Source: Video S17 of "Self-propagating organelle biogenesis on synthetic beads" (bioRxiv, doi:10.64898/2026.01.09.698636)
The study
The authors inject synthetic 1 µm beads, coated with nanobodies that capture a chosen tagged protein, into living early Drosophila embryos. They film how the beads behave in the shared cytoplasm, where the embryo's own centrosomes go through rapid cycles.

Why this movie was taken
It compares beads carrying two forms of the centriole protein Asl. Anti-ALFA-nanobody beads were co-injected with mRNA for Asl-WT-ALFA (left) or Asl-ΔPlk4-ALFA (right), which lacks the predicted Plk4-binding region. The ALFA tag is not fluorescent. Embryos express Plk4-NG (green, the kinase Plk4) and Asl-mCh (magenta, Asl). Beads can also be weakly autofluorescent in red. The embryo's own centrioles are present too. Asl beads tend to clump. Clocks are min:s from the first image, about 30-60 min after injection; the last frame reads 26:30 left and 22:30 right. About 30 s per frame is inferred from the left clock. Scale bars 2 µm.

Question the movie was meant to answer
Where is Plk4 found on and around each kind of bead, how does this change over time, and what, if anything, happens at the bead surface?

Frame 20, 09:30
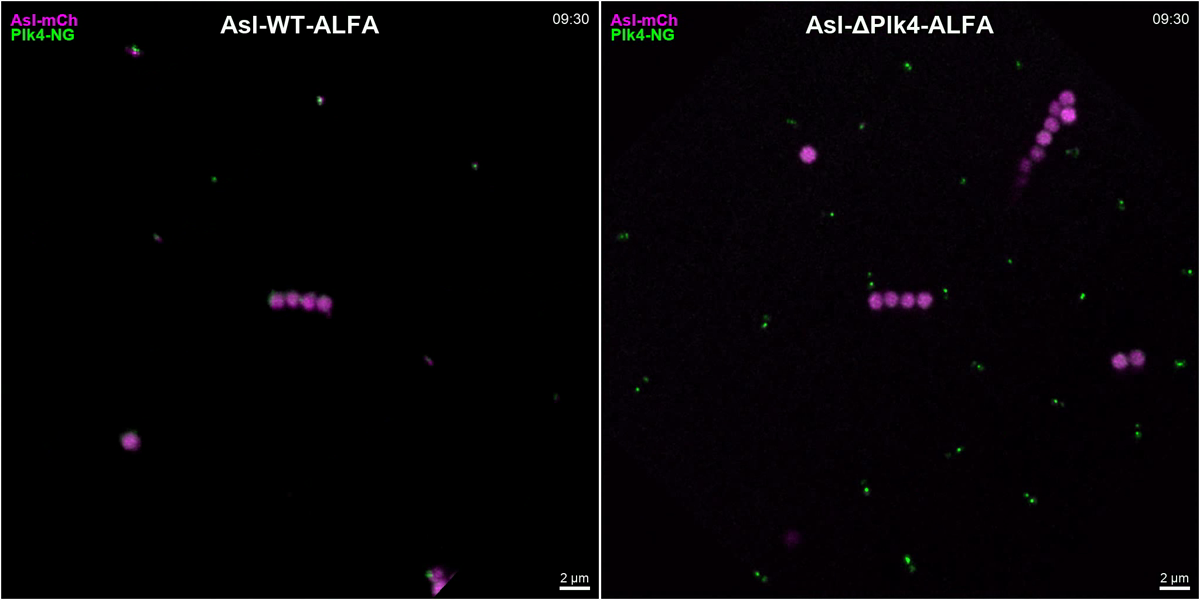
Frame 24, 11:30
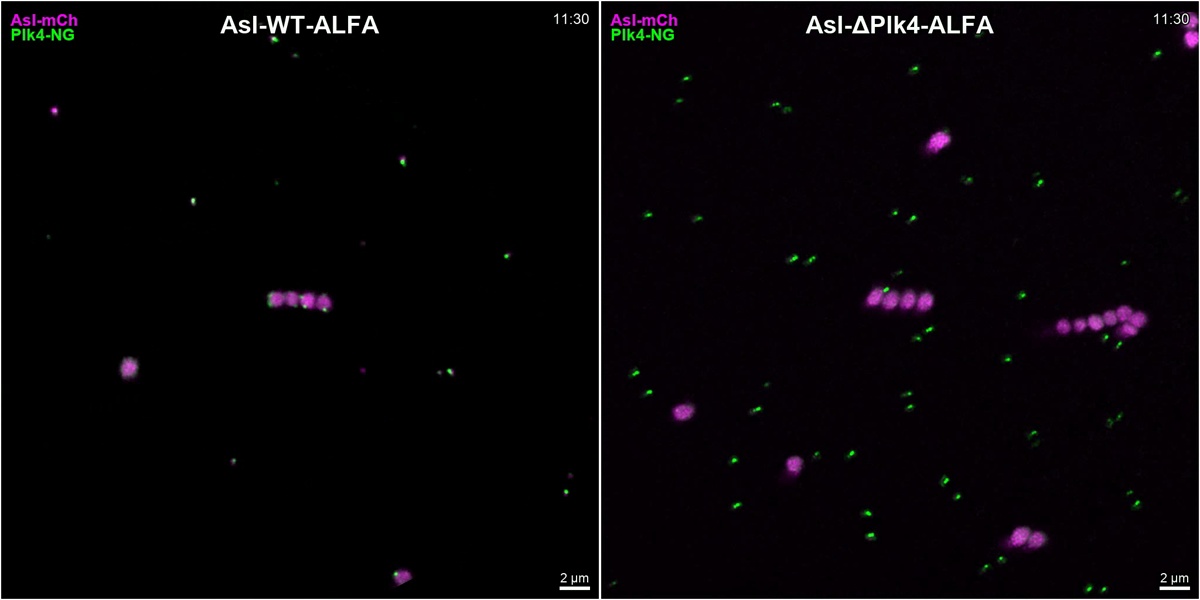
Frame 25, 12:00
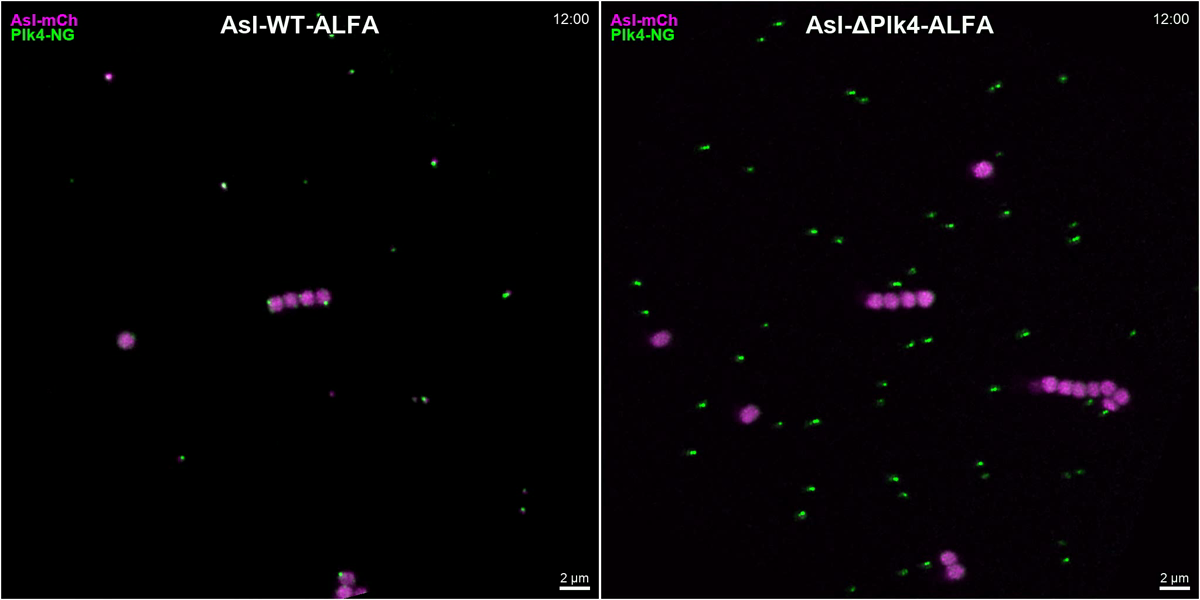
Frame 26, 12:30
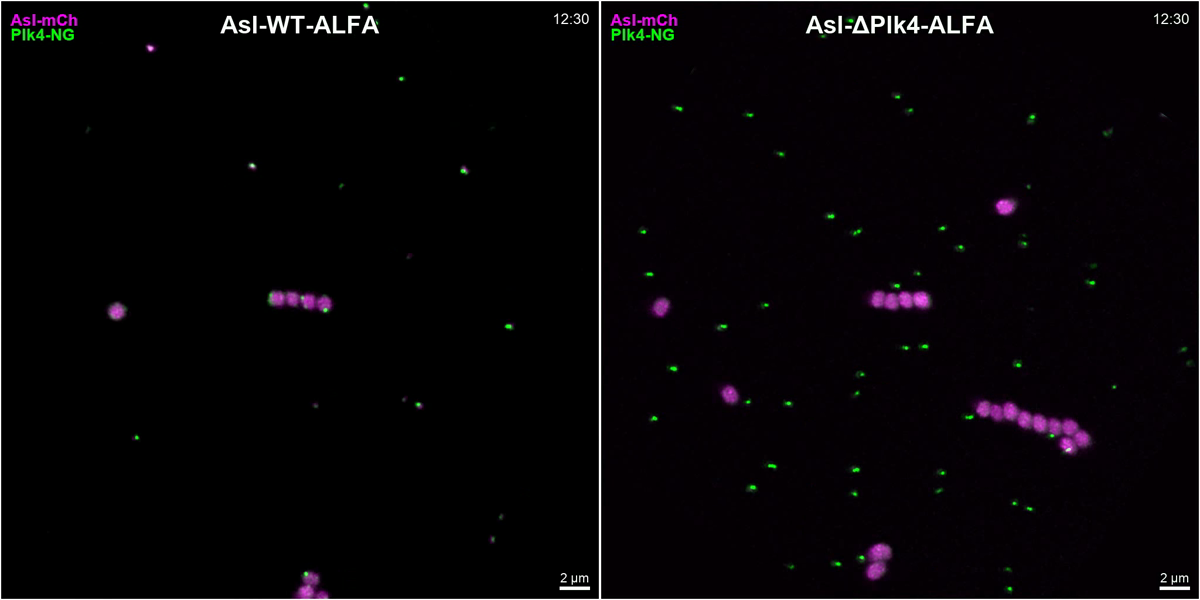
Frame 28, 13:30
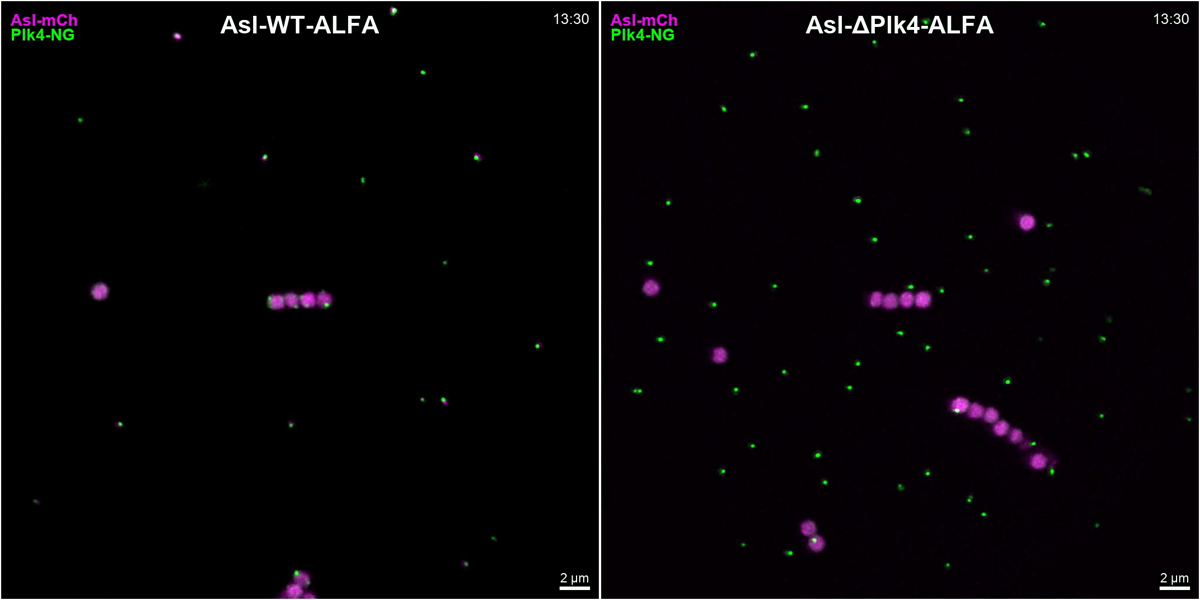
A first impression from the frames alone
Released Asl particles become able to recruit Plk4 only two to three minutes after leaving. Seen: the first particle is separate at 10:00, still almost without Plk4 at 11:30, and begins to carry it at 12:30. The second is clear by 23:00, has no Plk4 at 24:00, gains it from about 25:00 and carries a clear spot by 26:30. Asl is visible throughout, so Asl alone is not enough for immediate Plk4 loading. Known: new centrioles must mature after disengagement before acting as mothers. Inference: the particles may undergo a mother-like conversion, or wait for a cell-cycle signal or a changed form of Asl. A sequence of similar duration at two particles is more than passive coat debris would predict.

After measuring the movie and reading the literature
Released centriole-like particles pick up Plk4 late
In this movie, three of three particles freed beside Asl-coated beads carry Asl at once but gain the duplication kinase Plk4 only about two to three minutes later, which the authors already report; why they wait is not settled, because one of them seems to wait again a cycle later.

A bead coated with the centriole protein Asl sheds small particles. The first reader saw two that lack the kinase Plk4 on leaving and gain it minutes later. This is correct, and a third particle of unseen origin does the same: 3 of 3 in this movie. The first is a stalk at frame 20 and free at frame 21; its Plk4 stays at the floor for four frames, then climbs from 136 to 2387 in four more, with Asl present throughout. The second shows a clear gap at frame 47 and rises from frame 51.

The tests needed to explain the delay came out mixed, and the most important one, whether these particles duplicate, cannot be done here.

An embryo-wide signal is not enough by itself. In frames 21-25 the first particle has less Plk4 per Asl than any other free spot, and dots on the beads are already bright. Something about the particle matters.

Is it youth? One particle followed into its next cycle regains Plk4 promptly, ahead of the newborn of that cycle, as maturation predicts. The other appears to lag a second time, staying at the floor until about frame 52, alongside the newborn. Its track is isolated and secure to frame 44 but has a dim frame at 45. So the follow-up stands one for and one against. Separating pairs of free spots are also mixed. The small partner has less Plk4 at first in 5 of 5 pairs and at least doubles in 4 of 5, but in 2 of 5 its Plk4 per Asl is no lower than its partner's, and none starts as empty as the two bead particles. Centrioles and older bead-born particles cannot be told apart here. In Video S20, 3 of 5 released particles rise late, sooner than here, and 2 of 5 show no clear lag.

Maturation is therefore the leading account at about even odds. A slow-loading class of particle or a cell-cycle threshold remain open; birth and cycle stage coincide too closely to separate.

The paper already reports the event. The S17 legend says the particles 'initially do not recruit Plk4-NG, but become Plk4-NG positive a few minutes later, presumably as they mature', and Figure 5E shows it. Figures S3 and S14 show that bead-born particles vary at birth. That daughters need Asl before they can recruit Plk4 is known. What remains is a small lead: particles rich in Asl waited longest, and one may wait every cycle. Raw intensities from many tracked particles, aligned both to birth and to cycle stage, would decide it.

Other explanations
1. A slow-loading particle type: some bead-born particles load late in every cycle, not just after birth (about 20%). FOR: A lags in both cycles. AGAINST: B does not; n=2, with gaps in both tracks.
2. Cell-cycle gate with different thresholds (about 15%). FOR: onset is 6-7 frames after older spots start to rise, in both cycles, and A's second rise coincides with C's first, which fits a cycle clock better than a birth clock. AGAINST: an embryo-wide signal alone cannot explain why other spots are loaded in the same frames.
3. Gradual build-up under the display floor (about 10%). FOR: clipped, processed display. AGAINST: A is flat for four frames, then rises about 7-fold in two frames with steady Asl.
4. Refocusing (under 5%). FOR: A itself dims at frame 45, so loss from view does occur even though Methods describe maximum-intensity projections. AGAINST: Asl stays visible while Plk4 is absent in A and C.
5. Passive coat debris (under 3%). AGAINST: A shows a Plk4 pulse that rises and falls.

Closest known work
Nearest: the source preprint 10.64898/2026.01.09.698636 (opened): same event, movie and reading. Left as new: only the per-particle timing and the observation that A seems to lag again.
PMC4046630, Novak 2014 (passages read): Asl enters daughters around separation, is needed for first duplication, and probably localises Plk4. Same licensing logic; there the wait is for Asl, here it is after Asl.
PMC4918730, Novak 2016 (passages read): Cdk1/Sas-4/Polo conversion brings Asl to daughters, which otherwise cannot recruit Plk4. Same difference.
PMC7327525, Aydogan 2020 (passages read): Plk4 oscillation entrained by the cycle; no old-versus-new-mother lag in the passages returned.
PMC10659181 and PMC7328145: abstracts only, not opened.

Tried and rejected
Frozen frames: the right panel freezes from frame 46, the left does not. Whole-frame dimming: rejected, other spots are positive in the same frames. Embryo-wide signal as sole cause: rejected on the same ground. Fixed 2-3 min delay: not supported by S20. Close likeness to endogenous-type young partners: weakened on re-measurement with neighbours masked, since most carry Plk4 in proportion to Asl. Newborn-only delay: weakened by A's second cycle. Automatic linking swapped E1 young and, when unassisted, jumped from B to A at frame 22 and from A to C at frame 45; B was therefore read from the earlier track, which misses a frame and has large steps at frames 39-41. Not testable: origin of B, identity of free pairs as centrioles or older CLiPs, duplication.

